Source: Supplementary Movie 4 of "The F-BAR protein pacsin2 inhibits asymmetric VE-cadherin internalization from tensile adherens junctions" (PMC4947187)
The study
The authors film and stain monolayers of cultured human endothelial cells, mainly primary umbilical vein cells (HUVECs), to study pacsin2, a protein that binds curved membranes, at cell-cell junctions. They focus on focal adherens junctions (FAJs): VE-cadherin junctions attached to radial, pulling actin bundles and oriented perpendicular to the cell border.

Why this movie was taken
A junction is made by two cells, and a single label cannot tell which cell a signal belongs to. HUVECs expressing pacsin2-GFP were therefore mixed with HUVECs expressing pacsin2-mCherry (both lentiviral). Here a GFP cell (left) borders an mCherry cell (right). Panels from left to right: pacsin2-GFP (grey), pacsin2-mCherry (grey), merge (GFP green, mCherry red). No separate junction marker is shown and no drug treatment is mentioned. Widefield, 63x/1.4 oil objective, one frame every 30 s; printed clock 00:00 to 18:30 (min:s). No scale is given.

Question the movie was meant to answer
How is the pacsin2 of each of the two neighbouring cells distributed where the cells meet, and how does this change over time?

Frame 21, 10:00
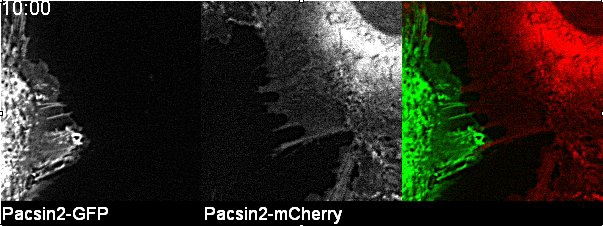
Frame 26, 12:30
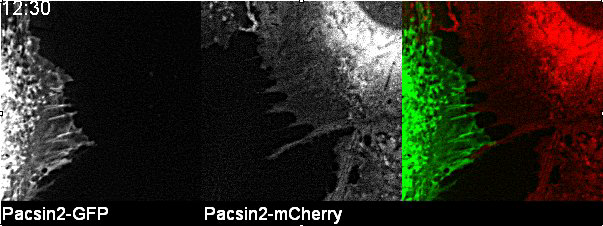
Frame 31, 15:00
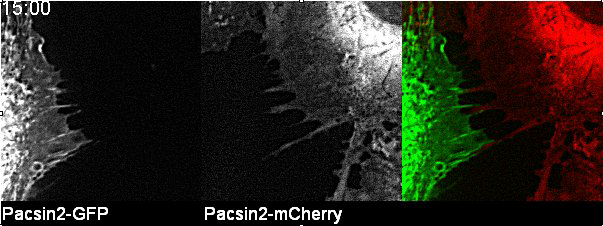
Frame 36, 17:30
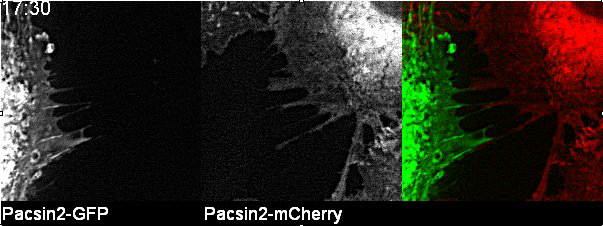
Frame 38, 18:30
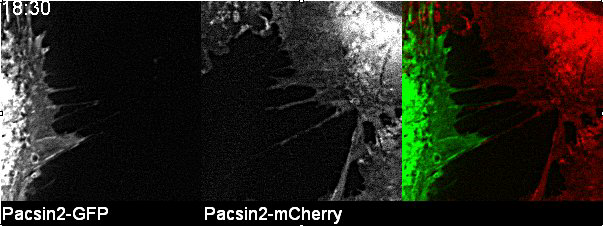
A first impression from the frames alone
Bridged fingers may seal off a gap that becomes a pacsin2-ringed compartment. Seen: neighbouring GFP finger tips become bridged around 10:00 and enclose a pacsin2-lined slit. The slit narrows to small holes by about 12:30, and a single ring appears in the same region at 13:30. The ring enlarges by 14:00-14:30, persists to 18:30 and shifts slightly inward. A second bridge encloses a small hole at 17:30. Known: macropinosomes usually form from folding ruffles. Inference: a contact under tension could take up membrane and fluid when paired retraction fingers seal at their tips, a route tied to junction geometry. Continuity between slit and ring is not proven, because several small holes exist in between.

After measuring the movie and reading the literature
Gap between cell fingers closes; ring appears nearby
In one blood-vessel lining cell, a slit between two neighbouring fingers is bridged and filled in within about three minutes, and two minutes later a lasting ring of the membrane-bending protein pacsin2, about 2 micrometres wide, appears next to the last remaining hole; the film is too slow, and the event too rare, to show that the slit became the ring.

When an endothelial cell edge retracts from its neighbour, the membrane web between its fingers withdraws and refills. The reader proposed that one such gap in the GFP cell sealed and became a pacsin2-ringed compartment, a possible uptake route.

What cannot be tested here comes first. There is no fluid tracer, membrane dye, endosome marker or depth, so closure and uptake are inference. The one continuity test available came out against the idea: the ring appears 7.5 pixels from the last hole, while a small hole 5.8 pixels away is still open and one persists beside the ring to 15:30. A second grey compartment is another possible parent.

What is seen is solid. The slit is open at 08:30, bridged at 09:00 amid bright tip ruffling, and shrinks from 100 to 20 pixels by 11:00 before vanishing; a round hole splits off its inner end and stays to 13:00. At 13:30 a ring appears, grows to about 2 um across and lasts through all 11 remaining frames (scale from Fig 3d). Its centre starts grey and then darkens, which suits a vacuole better than an open hole. Against that, its rim is no brighter than the earlier hole's, it is incomplete in some frames, its contrast fades after 17:00, and likely display sharpening weakens intensity arguments. About a third of its inward shift is common drift.

Bridging was followed by a ring in 1 of 3 events: the second bridge here closed without one, though only a minute remained, and the R50D mutant slit filled without one. That mutant cannot bind curved membrane, so a vacuole could be missed. None of 5 other movies repeats the sequence; a frame-by-frame detector found no lasting ring in 4 wild-type movies at the threshold that follows this one, with a few fainter candidates unchecked.

The paper uses the movie only to assign pacsin2 to one cell. Fig 3d contains the hole, unremarked; Figs 4, 7, 8, 10 and the supplement text do not describe the event. Sealing by colliding ruffles, or by membrane between spikes, is known in macrophages, and lamellipodial gap closure in endothelium. What is left is a single pacsin2-rimmed, vacuole-like ring beside a sealed slit.

My verdict: a vacuole formed at a ruffling margin is likely (about 60%); that this slit became it is possible (about 25%); a distinct junction-geometry route is an untested idea from one event. Fast 3D imaging with dextran would decide.

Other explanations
1) Ordinary lamellar gap fill-in plus an unrelated vacuole forming or arriving nearby, about 40%. For: 2 of 3 bridges end without a ring (one is in the R50D mutant, one is followed for 1 min only); a ring-like structure about 2 px in radius at f2-8 drifts inward with no visible slit sealing (contrast 27-72; faint). Against: closeness in time and place in the one event.
2) Descent from a different opening, about 20% (overlaps with the main reading). A grey rimmed compartment at about (35,178), f25-27, lies about 9 px from the new ring. For: similar grey interior. Against: longer jump.
3) An open hole through a thin lamella, about 15%. For: its rim is no brighter than that of the earlier hole, and the rim is not always complete. Against: it begins grey, then enlarges and darkens, and stays round away from the edge.
4) A neighbour's finger pushed into the cell (the paper's junction model), about 8%. Against: mCherry in the ring 9.7-11.9 versus 9.0-9.5 in nearby lamella and 7.8-8.3 cell-free; the slight excess is 1-2 grey levels and also occurs in the open hole (11.5 at f26), so I do not read it as neighbour signal. An unlabelled cell cannot be excluded.
5) Sharpening artefact, under 5%: can exaggerate rims, but an 11-frame ring appearing de novo is not explained by it.

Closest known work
Nearest, PMC8355319 (opened): in macrophages about 88% of macropinosomes form when ruffles collide with nearby membrane; it also discusses the 'tentpole' model, spikes with membrane filled in between. Same: membrane beside or between protrusions seals. Differs: macrophage ruffles, 3D membrane/PI3K imaging, no pacsin2 or junction.
PMC7815704 (opened): junction-associated intermittent lamellipodia close endothelial gaps. Same: lamellar fill-in; no vacuole in passages read.
PMC8110786 (opened): pacsin2/EHD4/MICAL-L1 tubular recycling compartment at asymmetric junctions. Same protein and place; tubules, not rings.
PMC9599675 (opened): macropinosomes from gaps between epithelial cancer cells; ligand-induced, over hours.
PMC3946293 (opened): VE-cadherin trans-endocytosis; neighbour's label taken in, not seen here.
PMC8236918, PMC2966440 (not opened): other proteins, including SNX-BARs, at macropinosomes.
Left as new: one pacsin2-rimmed, vacuole-like ring beside a sealed slit between fingers of one endothelial cell; the link is unproven.

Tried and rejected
Interior darkness (open versus closed): suggestive, limited by sharpening. Rim brightness as a sign of a new compartment: rejected, the earlier hole's rim is equally bright. Position linking at f27-28: against hole-to-ring. mCherry in the ring: 1-2 grey levels above lamella, also in the open hole, not usable. Ring detector in the main movie: also follows gaps between fingers (3 of 4 tracks at the strict threshold), so not a ring count; a first, slower version returned nothing. Early small ring at f2-9: contrast 17-72 in mottled cytoplasm, weak. Literature searches for pacsin2 on macropinosomes found none, not proof of absence.

